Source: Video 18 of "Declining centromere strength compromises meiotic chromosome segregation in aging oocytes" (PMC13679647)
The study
The authors compare oocytes from reproductively young and older female mice, and manipulate the centromere proteins CENP-A and CENP-C in oocytes, to ask how centromeres and the spindle relate to chromosome behaviour in meiosis.

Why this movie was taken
It is the aged control in an experiment with three groups: young oocytes expressing mNeonGreen, aged oocytes expressing mNeonGreen alone (this movie), and aged oocytes expressing mNeonGreen-CENP-C. The methods give C57BL/6 mice for this experiment, with aged meaning 10-11 months. Prophase-arrested oocytes were injected with mRNA, released from arrest and imaged live by confocal microscopy at 37°C. Single panel: chromosomes, labelled with H2B-mScarlet, are magenta; no mNeonGreen or microtubule channel is labelled in the frames. Z-stacks covered 70 µm every 6 min; how they were projected for the movie is not stated. Time 0 is germinal vesicle breakdown according to the paper; the printed clock runs from 0.0 to 14.5 h. Scale bar 10 µm.

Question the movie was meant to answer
How are the chromosomes arranged, and how do they move over time, in a maturing oocyte from an older mouse expressing only the control protein?

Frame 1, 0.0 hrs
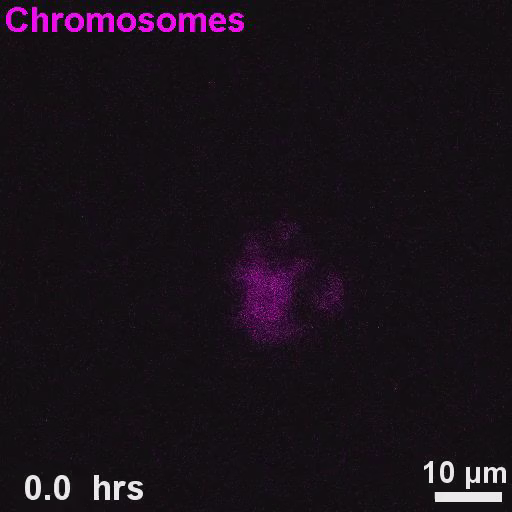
This mouse oocyte has just left its long prophase arrest: rising Cdk1-cyclin B activity breaks down the nuclear envelope and condenses the 20 bivalents, each a pair of homologous chromosomes held together by crossovers and by cohesin loaded before birth. In mouse oocytes generally, microtubules then organise around the chromosomes without centrioles, kinetochores built on centromeric CENP-A and CENP-C capture them, and the bivalents align over several hours. Homologues separate in anaphase I, one set leaves in a polar body, and the egg arrests at metaphase II. Cohesin is known to decline with maternal age; the study asks whether centromere changes also affect how chromosomes behave on the spindle. This aged oocyte expresses only mNeonGreen, so it supplies the baseline against which added CENP-C is judged.

At nuclear envelope breakdown, the chromosomes are unaligned. H2B-mScarlet marks one irregular chromatin mass, roughly 10 by 19 µm with its extensions, and a separate patch a few micrometres to its side, as expected of chromatin still spread through the former nuclear space. The signal is too dim and blurred to resolve bivalents, so the gap does not show a misplaced chromosome. The reporter is probably still accumulating, and spindle state cannot be judged without a microtubule label.

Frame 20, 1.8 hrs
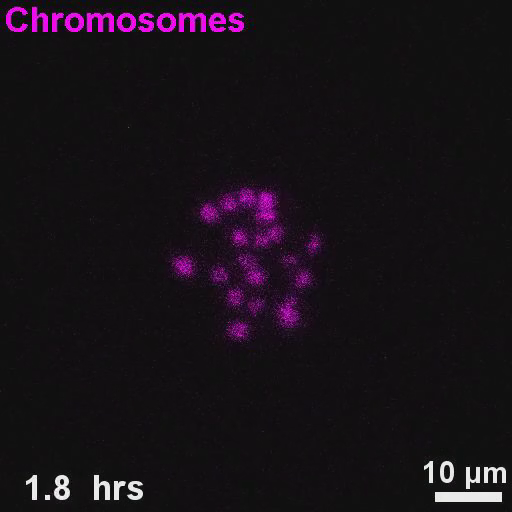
The oocyte resolves its chromatin into separate bivalents and spreads them outward, the opening phase of prometaphase I. Condensin-driven compaction probably turns the blurred mass into compact bodies: clumps begin to separate by 0.5 h, and by 1.8 h about 19 H2B-mScarlet bodies can be told apart, close to the 20 bivalents expected given overlap. The sharper, brighter signal fits compaction, though accumulating reporter may add to it.

Between 0.9 and 1.5 h, many bivalents line a rounded outline about 20 µm across, with others inside it. In other mouse oocytes, chromosomes are pushed onto the surface of a growing ball of microtubules before they gather into a belt around the forming spindle. This pattern fits that, but a projected shell and a true ring can look alike, and microtubules are unseen. By 1.8 h the outline is less regular and the bivalents still span about 22 µm, so they have rearranged without congressing. Scatter this early is normal and says nothing yet about ageing.

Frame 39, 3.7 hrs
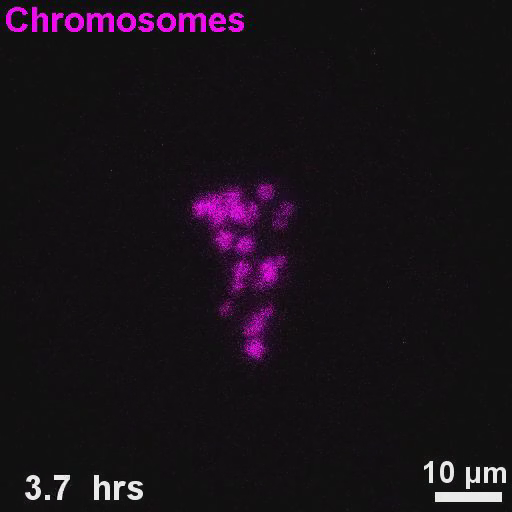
The oocyte gathers its bivalents from a scattered field into an elongated band, then stretches that band out, probably as its microtubule mass becomes a bipolar spindle. They first regroup without narrowing: at 2.4 h an upper and a lower cluster lie apart, still about 20 µm across. Between 2.7 and 3.1 h the array narrows to roughly 12 µm while lengthening to about 29 µm, and it goes on lengthening to about 34 µm at 3.3 h before shortening to about 27 µm by 3.7 h.

In other mouse oocytes, a spherical spindle is sorted into a bipolar one that then elongates, while bivalents slide along its surface toward a belt at the future equator (PMC12457643). A belt seen side-on would fit a narrow band, but a 34 µm file is much longer than the rounded field of 1.5 h, so at the peak some bivalents were more probably strung along the growing spindle's length. Rotation of the array could contribute to the sudden narrowing, and unseen poles leave this unproven.

The order is not yet tight: by 3.7 h the band has become a wedge, about 15 µm wide where many bivalents crowd together and tapering to a few at the far end. Incomplete alignment at this stage is still ordinary prometaphase I, not evidence of an ageing defect.

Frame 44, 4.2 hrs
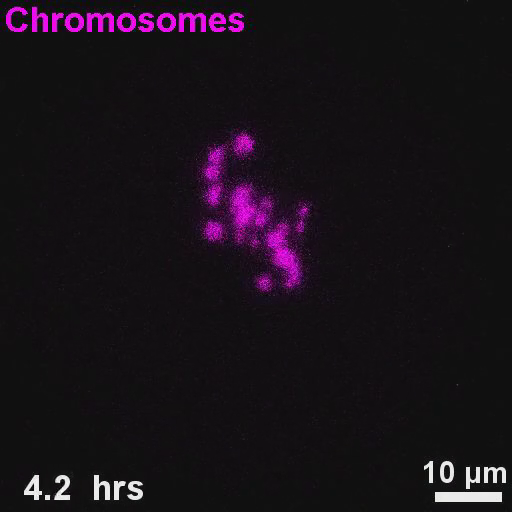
The bivalents are still moving within a forming spindle and have not settled into a metaphase plate. The wedge first turns into a slanted, more compact band, shortening from about 26 to 20 µm by 4.0 h. Two or three bivalents sit several micrometres to one side of the band at 3.9 h and lie closer to its far end by 4.2 h. Meanwhile, the crowded end loosens, leaving a curved file of about five bodies beside the band's core, and the array lengthens again to about 24 µm.

Loosening after tightening suggests bivalents are still being captured, released and re-captured. In other mouse oocytes, kinetochore attachments are unstable at this stage and are repeatedly corrected. Outliers on both sides would fit an incomplete plate seen side-on, though a tilted belt could look similar, and turning of the whole array may explain part of the change. Bivalents off the band at about 4 h remain compatible with normal prometaphase I; persistence would be more informative.

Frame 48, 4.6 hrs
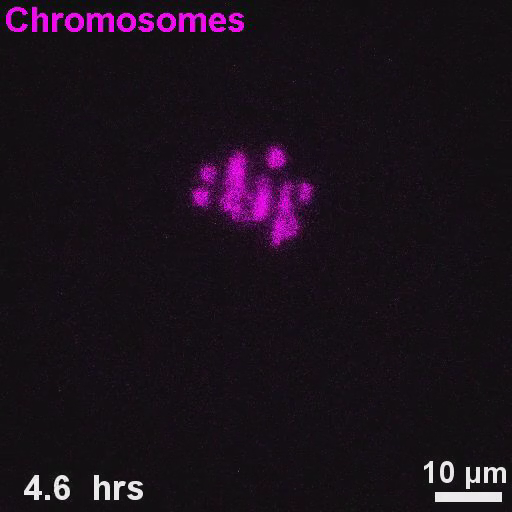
The oocyte draws its bivalents into a more compact array but still has not formed a metaphase plate. Within one 6-min step, the curved file beside the core collapses toward the band, and by 4.5 h the array has shortened from about 24 to 18 µm while its long axis swings by roughly 45°. Progressive swinging suggests the forming spindle is turning as a unit, with bivalents also shifting inside it; tilt in depth could account for some of the shortening.

At 4.6 h the array loosens again, from about 13 to 15 µm across. Several H2B-mScarlet bodies lie as parallel columns crosswise to its long axis, perhaps bivalents being stretched toward opposite poles, although the longest column, near 10 µm, probably contains more than one. Two bivalents remain apart at one end from 4.4 h, with single ones along other edges. Attachment therefore seems unsettled, which is still compatible with normal prometaphase I.

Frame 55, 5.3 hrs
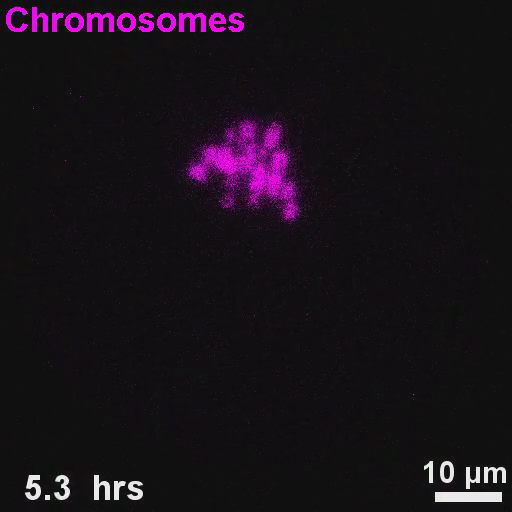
The oocyte keeps reshuffling its bivalents without making net progress toward a metaphase plate. The array measures about 18 by 15 µm at both 4.6 and 5.3 h, but its internal arrangement changes from one time point to the next. The parallel columns blur into a common mass by 4.8 h, which weakens my suggestion that they were bivalents under stable tension. By 5.1 h many bivalents crowd into a core with one short file projecting from it; by 5.2 h they fan out again, with several along a curved edge.

This tightening and reopening fits continued correction of unstable kinetochore attachments, though a tilted belt turning in depth could produce some of it. One side of the array behaves differently: of the two bivalents that stood apart there, one is left alone by about 4.9 h and keeps about 4-5 µm from its nearest neighbour while the rest reshuffle. The gap partly fills at 5.3 h, but the bivalent remains a distinct body, so it has not clearly been drawn in. The array's 4 µm shift cannot be called spindle migration without the cortex as a reference. Prometaphase I at this time is not clearly delayed.

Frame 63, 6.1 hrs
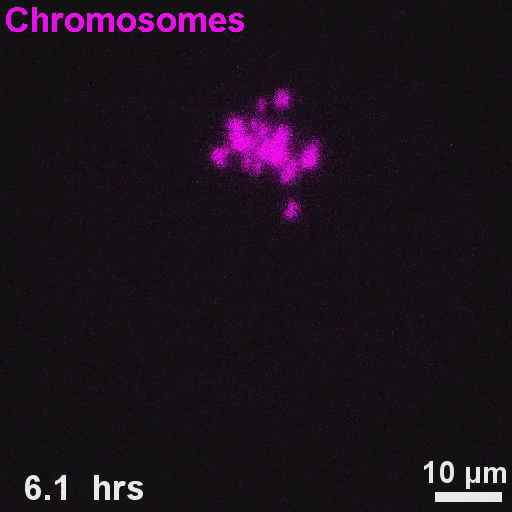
The oocyte now packs most of its bivalents into a compact, slanted core, but a few stay off it, so prometaphase I continues. The group opens at its edges from 5.4 h, and by 5.6 h most bivalents form a denser band with separate H2B-mScarlet bodies around it. By 6.1 h the core is about 13 by 7 µm, while outliers on opposite sides lie some 17 µm apart, each about 5-6 µm from its nearest large neighbour.

If the core is a plate forming edge-on, these two are probably bivalents left toward opposite spindle poles, held by attachments not yet biorientated. Their persistence for about half an hour makes passing flicker unlikely, although unseen poles leave this unproven. The bivalent at one end of the array, alone there since about 4.9 h, also still stands some 4-5 µm off its neighbours, so the brief partial closing of its gap at 5.3 h did not last.

A smaller, dimmer body near one outlier carries roughly half the signal of a neighbouring bivalent. That would fit a separated homologue, and in aged mouse oocytes most meiosis I errors are preceded by bivalents splitting into univalents (PMC4507009), but a bivalent out of focus or from a small chromosome is equally possible. Alignment looks slow beside the young control of this experiment, already a compact plate by this time, yet one oocyte of each cannot establish an age effect.

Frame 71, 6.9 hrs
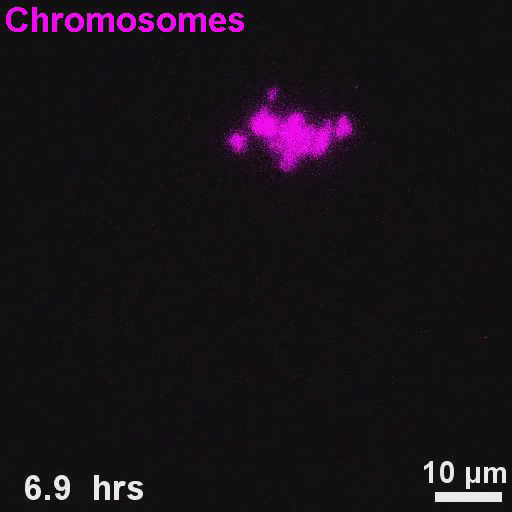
The oocyte now recovers the two bivalents that had lain on opposite sides of the core, its clearest step yet toward a metaphase plate. The lower outlier travels about 4 µm toward the core between 6.2 and 6.4 h, hesitates at its edge, then merges by 6.9 h. The opposite one holds off until 6.6 h and has probably joined the mass by 6.8 h, leaving only a small, dim H2B-mScarlet body on that side. Fast inward movement after a long delay fits correction of a faulty attachment and congression, although motion in depth could hide part of the path.

The array flattens to about 19 µm long and 9 µm across, excluding the dim body. Two remaining outliers lie near its ends; if the band is an edge-on plate, they may be peripheral members rather than poleward bivalents. One separates from the core only at 6.2-6.3 h and is nearly touching it again by 6.8 h. The other keeps its gap, and it or a bivalent like it has held the same place, about 8 µm from the array's centre, since about 4.9 h, so alignment is incomplete. The dim body's identity remains unresolved.

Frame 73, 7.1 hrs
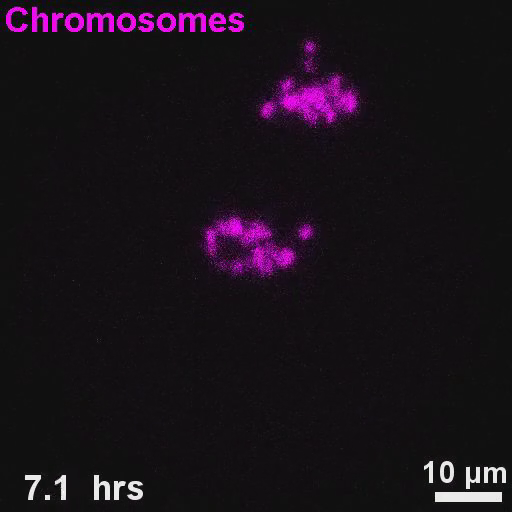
The oocyte enters anaphase I, separating its homologues into two sets. In oocytes generally, APC/C destroys securin and cyclin B, then separase cuts Rec8 cohesin along chromosome arms, while shugoshin-PP2A protects centromeric cohesin and keeps sisters paired. By 7.0 h the band opens into many smaller H2B-mScarlet bodies with gaps between them, probably homologues starting to part; by 7.1 h the two sets lie about 24 µm apart, too fast to follow at 6-min sampling.

One set forms a hollow ring, fitting chromosomes arranged around the spindle and seen obliquely. A body several micrometres to its side carries at least a whole homologue's signal and may be a peripheral member or a laggard. Where one dim body was seen before, two faint ones already lie 10-13 µm poleward of the array's centre at 7.0 h. They hold roughly three quarters and half of an average homologue's signal, so two chromatids of one homologue or two small whole homologues both fit.

The direction of separation now helps to place the outlier of 6.9 h: if the spindle had not turned, it lay about 7 µm sideways of the array's centre and only 4 µm toward a pole, so it was more probably a peripheral plate member than a polar bivalent. Anaphase therefore need not mean that the checkpoint ignored a misaligned chromosome, and onset near 7 h does not show that the earlier alignment was fast.

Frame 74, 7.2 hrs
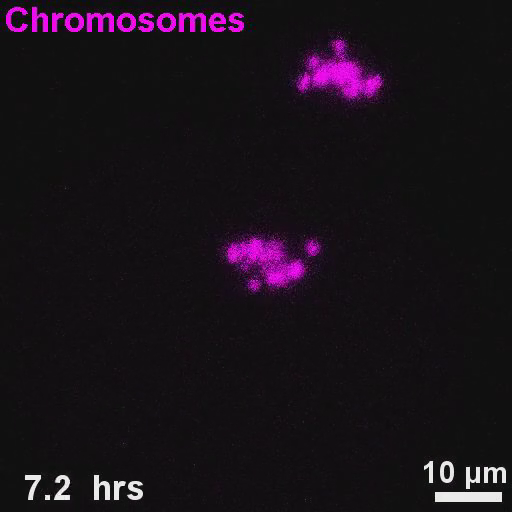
The oocyte continues anaphase I, carrying its two sets of homologues further apart and drawing each set together. Their centres move from about 24 to 30 µm apart, roughly 1 µm per minute, along almost the same axis. With the sets already far apart, spindle elongation probably contributes alongside poleward pulling, but the poles are unseen.

The upper set narrows from about 15 to 13 µm and bows, with its ends trailing toward the midzone, as expected if kinetochore fibres converge on a pole. The lower set's hollow partly closes. No H2B-mScarlet body remains visible between the sets, so there is no sign of a bridge or a midzone laggard, though a faint chromatid could be missed.

The body beside the lower set keeps pace with it, making a peripheral chromosome more likely than the laggard I considered. The upper set catches up with the faint poleward material, now seen as one body about 4 µm from the set's centre; whether the second has merged or overlaps is unclear.

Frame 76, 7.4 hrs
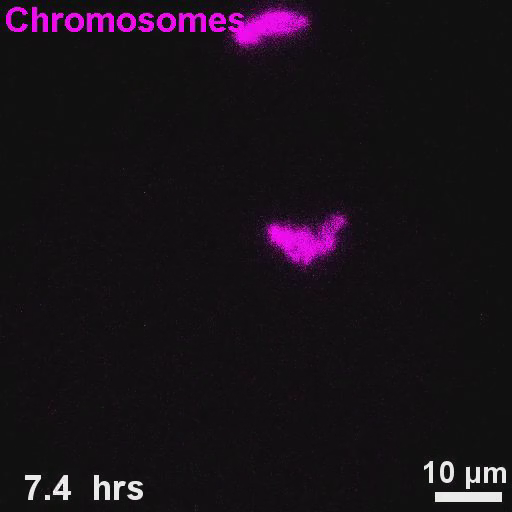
The oocyte finishes most of its anaphase I separation and gathers each homologue set into a compact mass. The set centres move from about 30 to 32 µm apart by 7.3 h, then hold near that distance, so separation has slowed sharply, at least in projection.

The upper set tightens from a bowed cluster into a bar about 11 µm long. Its poleward body is no longer distinct by 7.3 h, so it probably joined that set or overlaps it; whether it was separated chromatids remains open. The lower set closes its hollow into a V, its arms trailing toward the midzone, and takes in the side body, supporting a peripheral chromosome.

The axis joining the sets swings about 30° as both shift, fitting rotation of the whole spindle or of the oocyte itself. Polar body extrusion may be starting, probably with the farther-moving upper set, but without a visible cortex this is a guess.

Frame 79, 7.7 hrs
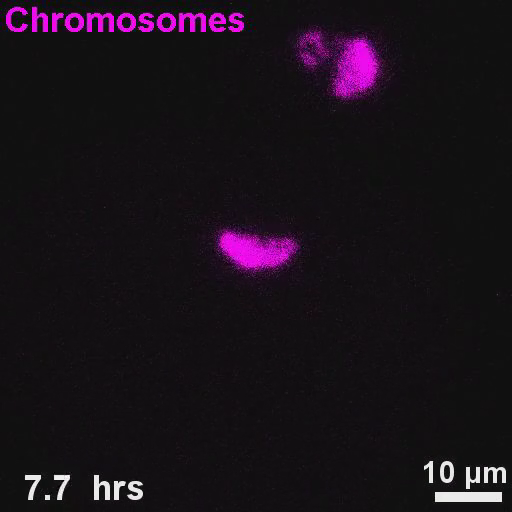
The oocyte has probably moved from anaphase I into polar body formation, with the two homologue sets no longer separating and behaving differently. They stay about 31-32 µm apart while the axis joining them swings back and forth, then turns roughly 35° between 7.6 and 7.7 h. The upper set moves about 12 µm in that step, the lower about 6 µm the opposite way. Rotation of the oocyte, or a polar body shifting beneath the zona, would fit.

The lower set draws in its trailing arm, closing its V into a smooth crescent about 12 µm long in which single chromosomes can no longer be seen. That fits interkinesis, when chromosomes in other mouse oocytes stay together and partly decondense for some 40 min before meiosis II (PMC6680117), although tight packing alone would also hide their outlines.

The upper set instead loosens by 7.5-7.6 h, then appears as a compact mass plus a dim, ring-like H2B-mScarlet body about 4-5 µm wide. Scattered chromosomes in a forming polar body could explain this. It may also be the earlier poleward material re-emerging after overlap, but I cannot trace it, so premature chromatid separation remains unproven.

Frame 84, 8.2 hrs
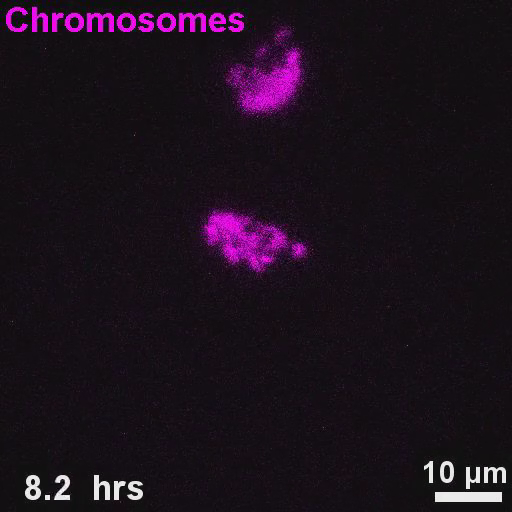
The egg's retained chromosomes probably leave interkinesis and enter prometaphase II. In mouse oocytes generally, DNA is not copied between the divisions; Cdk1-cyclin B activity recovers, chromosomes condense and individualise again, and a new spindle assembles around them. Here the lower set remains a smooth crescent through 7.8 h, then opens from one side at 7.9 h. By 8.2 h separate H2B-mScarlet bodies are visible through most of it, so the chromosomes are probably losing their clustering as new microtubules engage them. About 70 min from anaphase onset to this point is close to the roughly 80 min reported in young mouse oocytes (PMC6680117).

One body, about 2 µm across, separates from the group's end by 8.1 h and remains apart. It could be an unaligned dyad or a lone chromatid; this resolution cannot decide.

The upper set keeps changing shape and position, its distance from the lower set varying between about 24 and 35 µm, while the lower set moves little. This favours a mobile, tumbling polar body over the whole-oocyte rotation I considered. Its small, dim bodies appear and disappear as it turns, so they remain unidentified.

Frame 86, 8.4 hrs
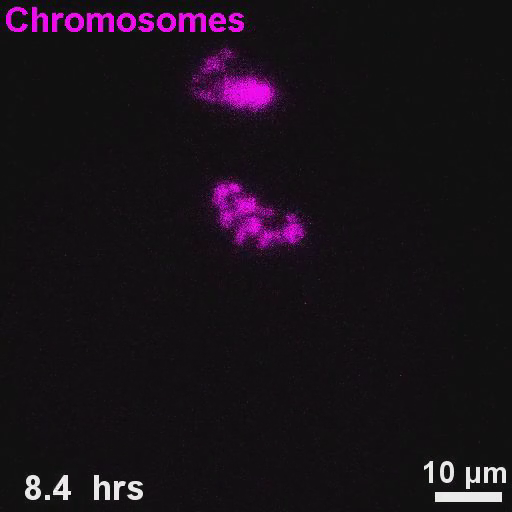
The egg's retained chromosomes go further into prometaphase II, loosening into individual bodies within one elongated group. The body that stood apart at the group's end has rejoined by 8.3 h, so the separation was brief; this fits a dyad captured by the assembling spindle, though a turn in depth could also close the gap. By 8.4 h, H2B-mScarlet bodies and short files are separated by clear gaps across a band about 15 by 6 µm. New microtubules are probably pushing and pulling on dyads without yet aligning them, and single chromatids still cannot be told from dyads.

The sets lie about 23, 29 and then 19 µm apart, and in the last step both move toward each other. A polar body shifting in depth beside a turning egg is likely, but its partial retraction cannot be excluded without a membrane marker. The upper set now packs most of its chromatin into a smooth, dense mass, while a faint hook of chromatin stays outside it, perhaps scattered polar-body chromosomes.

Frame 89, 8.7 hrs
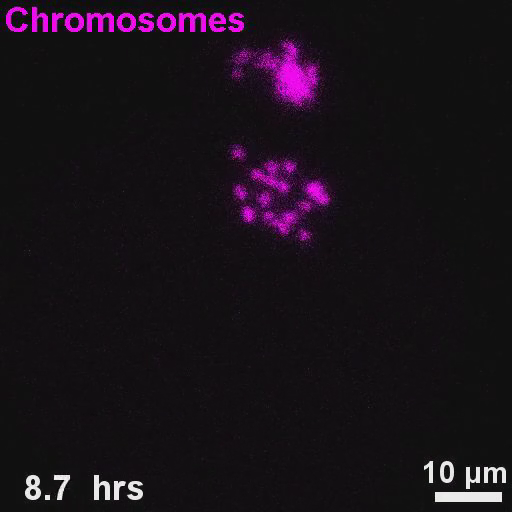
The egg's retained chromosomes disperse into single bodies as prometaphase II advances, probably because microtubules assembling around them push them outward, much as in early meiosis I. The band curves into a J by 8.5 h, then opens by 8.6 h, and by 8.7 h H2B-mScarlet bodies spread over about 15 by 15 µm, compared with 15 by 6 µm at 8.4 h. A band turning face-on could explain some of this widening.

Roughly 15 bodies can be told apart, fewer than the 20 dyads expected, so some overlap. The bright end body becomes two-lobed by 8.6 h, suggesting neighbouring dyads, and a 6 µm rod may be several in a file. One small body lies about 4 µm off the group on the polar-body side, too briefly to call misaligned; dyad or chromatid remains open.

The sets stay about 17-20 µm apart, so the approach has halted without merging. The polar-body chromatin keeps changing shape, again consistent with tumbling.

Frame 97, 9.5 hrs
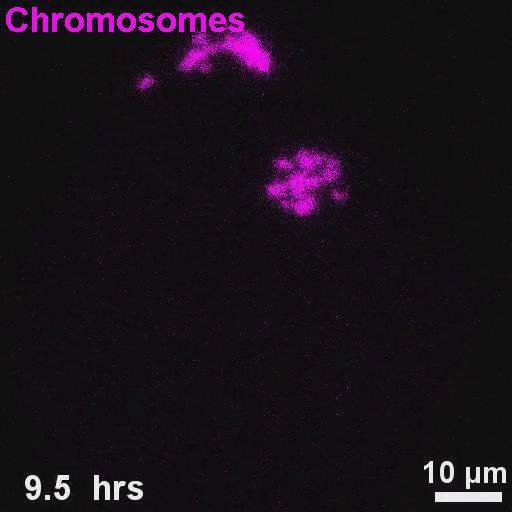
The egg's retained chromosomes draw together after dispersing, as prometaphase II moves from scattering toward congression. The lone body on the polar-body side rejoins between 8.8 and 9.0 h, so it was only briefly apart, and the group contracts from about 15 by 15 to 13 by 11 µm. Microtubules are probably sorting into a compact bipolar spindle and pulling dyads inward. At 9.4 h the H2B-mScarlet bodies form roughly three parallel rows, the middle one about 8 µm long, but by 9.5 h these have merged into an uneven mass. That suggests attachments are still shifting, though a turning plate seen nearly face-on could look similar. One small body has stayed near the edge since 9.2 h; dyad or chromatid is still undecidable.

The polar body has nearly stopped tumbling: its chromatin forms an arch that hardly changes after 9.1 h. A small body stays about 6-7 µm beyond the arch, which makes it a real separate piece of chromatin. Its signal is about that of an average dyad in the egg, so a whole stray chromosome is more likely than one chromatid, although chromosome sizes differ. Polar-body chromosomes scatter in the young control too, so this is not a sign of age. The sets lie about 22 µm apart again, which argues against retraction of the polar body.

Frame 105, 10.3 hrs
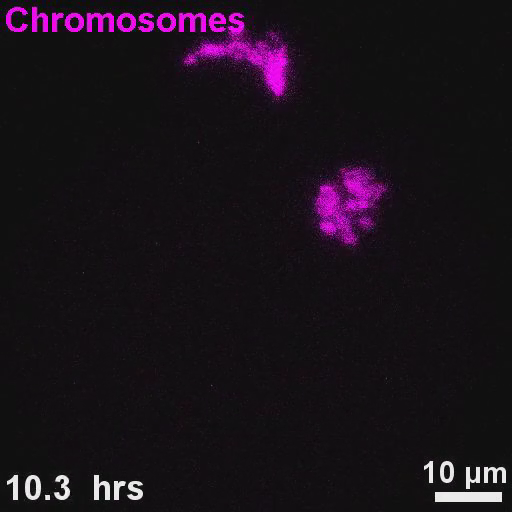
The egg's retained chromosomes keep rearranging in prometaphase II and have not settled into a plate. The group narrows slightly by 9.8 h, then opens again from 10.0 h: H2B-mScarlet bodies separate, a curved file appears at 10.2 h, and by 10.3 h two clusters flank a cleft about 1 µm wide. The overall size stays near 11 by 12 µm, so this is reshuffling inside one spindle rather than separation; a ring-like plate tilting toward face-on could also open such a gap. Without fertilisation or activation, mouse eggs normally hold at metaphase II.

The small edge body stays about 2 µm off until 9.8 h, then lies against the group by 9.9 h, probably captured, although similar bodies remain at that edge.

The sets move from about 23 to 27 µm apart, perhaps through spindle movement or egg rotation. The polar-body arch holds until 10.2 h, then swings suddenly by 10.3 h, so its earlier stillness was a pause. Its stray chromatin is no longer distinct and may overlap the arch's thin end.

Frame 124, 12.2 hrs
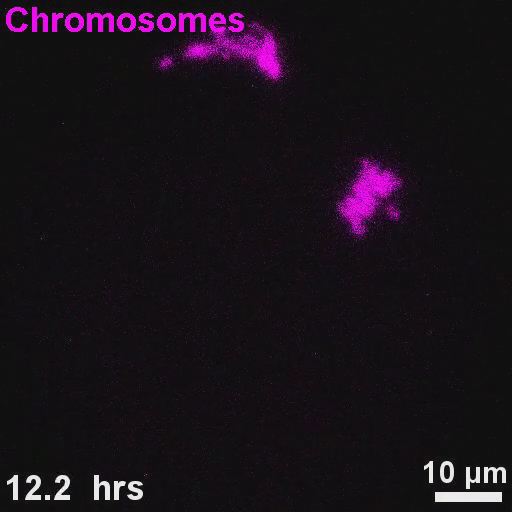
The egg's retained chromosomes now gather into their most plate-like arrangement of meiosis II, probably approaching metaphase II. The cleft of 10.3 h does not persist: by 10.6-10.9 h most chromatin lies in a dense band along one side, with fainter bodies looping around gaps. The group becomes denser by 11.3-11.6 h, bows into an open arch at 11.9 h, and by 12.2 h forms a slanted bar about 12 by 7 µm. Dyads congressing on a bipolar spindle would produce this, but a ring-like plate turning from oblique to edge-on could too; both probably contribute.

One small H2B-mScarlet body stays off the bar, separated by a narrow gap. If the bar is an edge-on plate, this body lies toward a pole, as an unaligned dyad or single chromatid would; I cannot trace it back reliably.

In the polar body, the stray chromatin is distinct again by 10.6 h and holds its position beside an almost unchanging arch, so its earlier disappearance was probably overlap.

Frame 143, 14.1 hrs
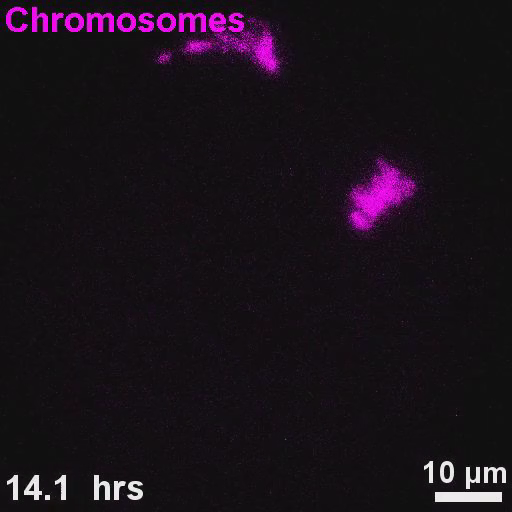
The egg now holds its retained chromosomes in what is probably a metaphase II plate. The slanted bar keeps a size near 12 by 7-8 µm for almost two hours, rocking and drifting by 3-4 µm and partly back, and shows no separation into two sets. In mouse eggs generally, Emi2 restrains APC/C at this stage, preserving cyclin B and centromeric cohesin until fertilisation.

The small body beside the bar is no longer distinct by 12.5 h, so it probably congressed, although overlap in depth could hide it. The plate stays uneven: faint H2B-mScarlet bodies stand out from its opposite flank at 13.3 h and again at 13.6-13.7 h, then draw back, and at 14.1 h a rounded body marks one end while the other flares. Dyads probably still oscillate on the spindle, but their sister pairing cannot be resolved.

The polar-body arch and its stray chromatin hold their shape and place but fade, losing about 30% of their H2B-mScarlet signal since 12.2 h while the egg's chromosomes stay equally bright. Bleaching should dim both sets, so the polar body is probably degenerating and losing labelled histone, although drift out of the imaged depth could contribute. The stray piece's identity remains open.

